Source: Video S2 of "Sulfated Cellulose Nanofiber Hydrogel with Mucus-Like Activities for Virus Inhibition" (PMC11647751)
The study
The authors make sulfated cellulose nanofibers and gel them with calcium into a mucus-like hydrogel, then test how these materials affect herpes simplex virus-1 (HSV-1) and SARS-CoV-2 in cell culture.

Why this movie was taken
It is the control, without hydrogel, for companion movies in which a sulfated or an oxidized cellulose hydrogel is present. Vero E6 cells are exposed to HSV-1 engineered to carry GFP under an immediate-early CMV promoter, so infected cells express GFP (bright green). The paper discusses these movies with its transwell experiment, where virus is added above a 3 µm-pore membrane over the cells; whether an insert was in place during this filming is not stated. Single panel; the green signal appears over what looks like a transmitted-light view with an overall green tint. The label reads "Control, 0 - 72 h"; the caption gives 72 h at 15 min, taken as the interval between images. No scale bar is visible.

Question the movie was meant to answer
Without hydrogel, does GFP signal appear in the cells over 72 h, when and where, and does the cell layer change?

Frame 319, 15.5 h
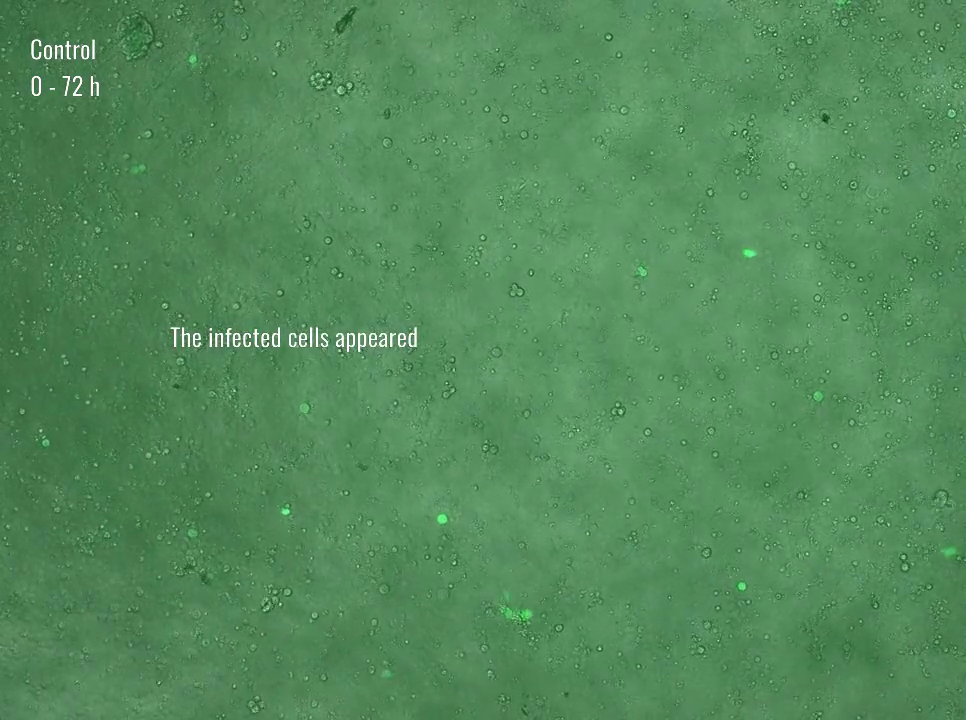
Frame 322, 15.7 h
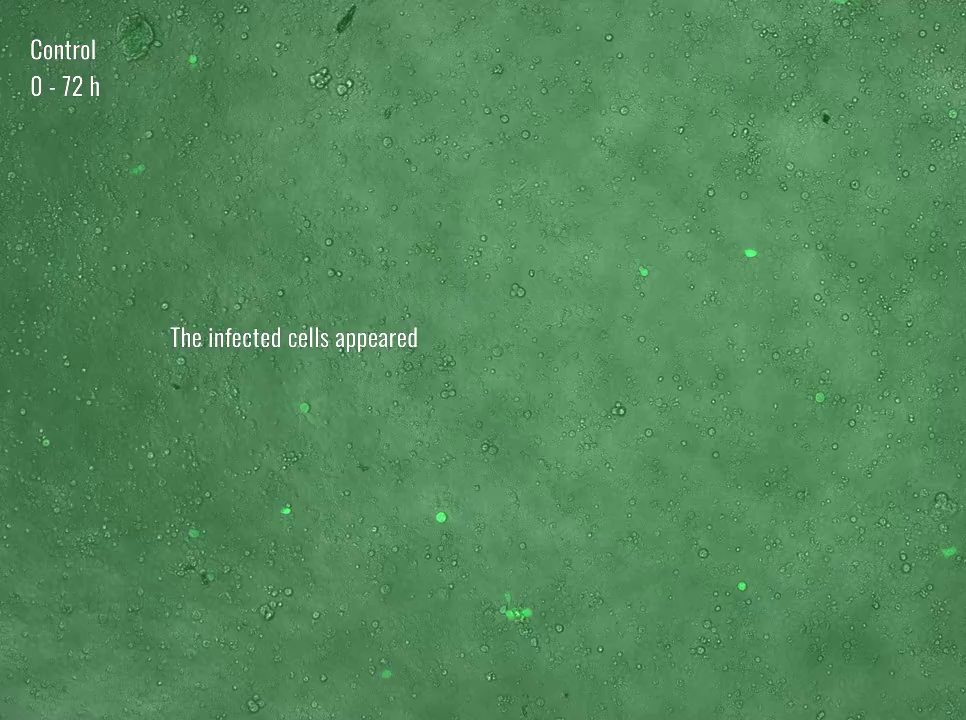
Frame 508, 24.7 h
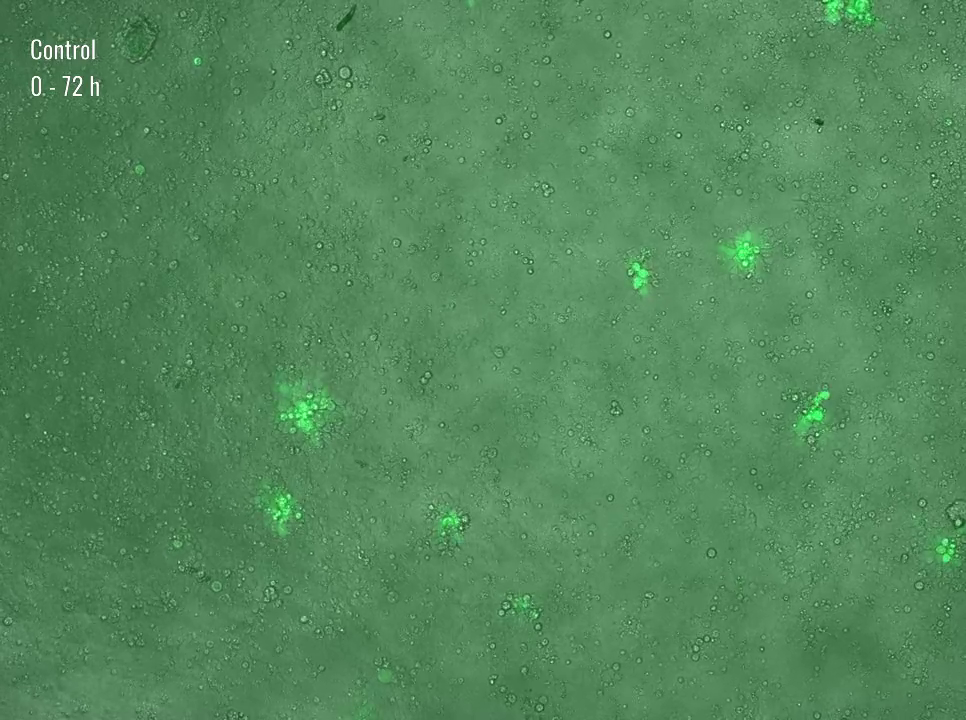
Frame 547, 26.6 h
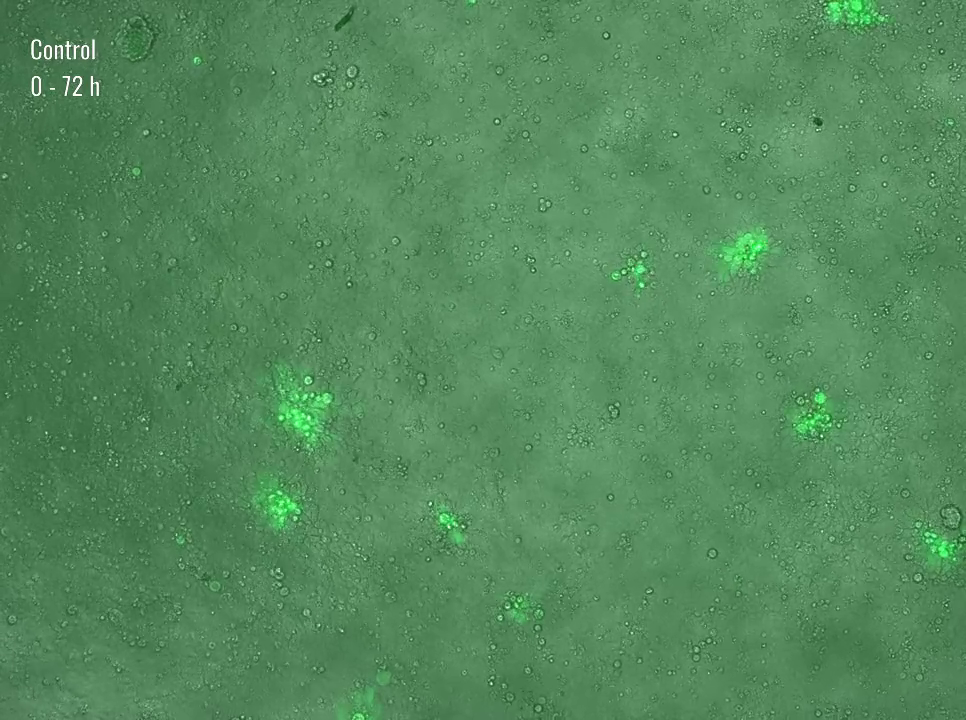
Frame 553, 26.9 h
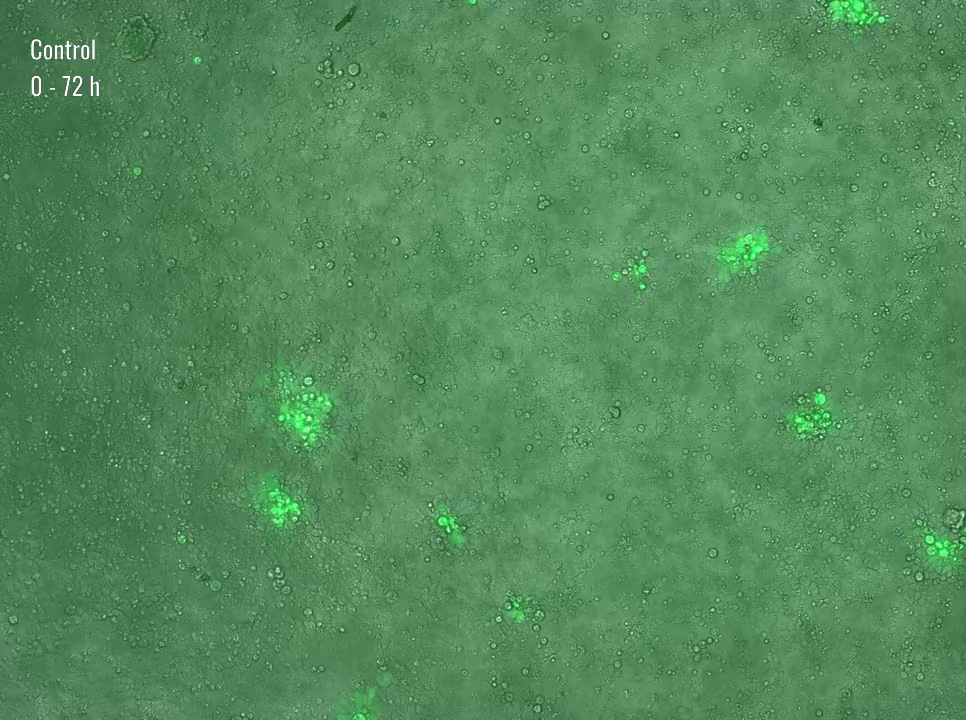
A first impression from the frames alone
Late 'distant' foci arise where early single infected cells sat without spreading for a day or more. Seen: from about 10 to 14 h two small GFP-positive bodies lie at upper left and one near the left edge. None builds a plaque while central founders do; the topmost stays compact to about 27 h and the second is still faintly visible near 31 h. Foci then appear at closely matching places relative to fixed debris: upper left from about 39 to 42 h, its lower extension from about 47 h, and the left-edge body bright by about 57 h. My notes read the upper-left focus as new seeding by released virus. Inference: some late foci may instead be very delayed plaques from first-round cells, through slow, low-output or paused infection, debris-bound virus, or faint infection of neighbours below detection. That would weaken the main evidence for long-range seeding. Chance overlap is possible, and the match is judged at contact-sheet resolution.

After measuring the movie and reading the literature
Late foci near silent cells may be chance
Some early virus-infected cells glow alone without spreading, and although later infection patches started two to three cell widths from three of four of them in this movie, over two movies such nearness was not clearly more common than chance, with too few cells to rule out a modest link.

First, what is missing: adding neutralising antibody after entry, and raw GFP, would decide this, and neither can be run here. The statistical tests that could be run are inconclusive and have limited power.

The question was whether late, apparently distant HSV-1 foci in the control movie are slow plaques founded by first-round cells that stayed single.

The early cells are real. Three green cells at the left appear by about 10 h and do not spread while central founders build plaques. The microscope hardly moves. Cells A and B remain small green balls to about 38 and 47 h, but C is gone by 17 h. Persistence is the exception: of 19 silent cells in two movies, 17 had lost their signal by 34 h. Whether they died, detached or stopped is not shown.

Late foci lie near A, B and C, but 0 of 3 start on the cell. They begin 22-34 pixels away, about two to three cell widths, and beside A and B the old cell is still there. Future focus centres match blank spots until about 34 h, although compressed video could hide dim signal. One companion cell goes the other way: of 15, one shows green returning at its own spot after a blank period.

Proximity could still mean short-range seeding. From about 35 h new green spots appear over much of the field, so near matches are expected. In this movie 3 of 4 silent cells had new green within 40 pixels by frame 901 against 1.1 expected (p about 0.06); in the oxidized-cellulose companion 5 of 16 sites, one a false detection, against 4.4-5.1. Pooled, 8 of 20 against 5.5, p 0.125. At 30 pixels the pooled counts exceed expectation at every threshold, p 0.055-0.126; at 55 pixels the excess vanishes. If one silent cell in five seeded a focus, the main test would notice only about half the time. The sulfated companion had one usable cell.

So the literal delayed-plaque reading is not supported (about 7%), short-range seeding by some silent cells stays open (about 25%), and coincidence within a general second wave is favoured (about 63%). The carrier of that wave is unseen.

The source paper uses the movies only for time of first infection. Variable single-cell HSV-1 outcome, including in Vero cells, is known. Only the spatial link would be new, and it is unproven in these few cells.

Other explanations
1. Short-range seeding by some silent cells onto cells 2-3 widths away, about 25%. For: offsets of 22-34 px, S2 3/4, pooled excess at 30 px. Against: pooled p 0.055-0.68 over nine settings, none below 0.05; future centres blank until frame 703. Low power, so a modest effect remains open.
2. True delayed plaque, the same cell or its faint neighbours blooming, about 7%. For: in S3 1 of 15, (799,174), green returns at the spot by frame 901; compression may hide dim GFP. Against: 0 of 3 in S2; C is gone by 17 h; 17 of 19 silent cells have lost signal by 34 h. The S3 return follows a blank period and could be new infection.
3. Local patch effect (susceptibility, density, debris-bound virus), about 5%; untested, and matching on distance to plaques does not remove it.
Artefacts: drift negligible; captions and debris masked; background changes between frames 928 and 934, so the main test stops at 901.

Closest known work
Nearest, PMC10542126 (opened): single-cell HSV-1 reporter infection in drops, including Vero; variable onset, variable progression from early to late reporter, variable productive outcome. Same: early-reporter-positive cells differ in whether and when they progress. Differs: isolated cells, no monolayer spread.
PMC6570482 (opened): HSV-1 ICP4-YFP time-lapse in fibroblasts; cell variability, abortive infections, later secondary peaks. Differs: MOI 2, and its abortive cells are largely reporter-negative, unlike these GFP+ cells.
PMC8310316 (opened): live plaques including HSV-1 in Vero; radial waves under overlay, no silent founders in the passages read.
PMC4863613 (opened): simulated cell-free against cell-cell spread, adenovirus and vaccinia.
PMC11598947 (search result only): poliovirus single-cell donor-recipient spread.
Left as new: only the unproven spatial link between silent GFP+ cells and late foci, 8 of 20 against 5.5 expected.

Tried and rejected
Nearest-focus distances for A, B, C in the left third gave p 0.02-0.075, but cells and region were picked after seeing the match; adding E gave 0.10-0.31. Replaced by all silent cells matched for distance to plaques. (948,118) dropped: dim, near the edge, plaque grows in from the side. D (190,535) dropped: close to an early plaque that later overruns the area. Frames after 928 not used for the main claim; with them S2 is 3/4 against 1.9 and S3 8/16 against 9.2 by frame 1051. One run gave no output, redone in a check. My first version called the cells dead ends at 70%; lowered after the pooled and power tests.

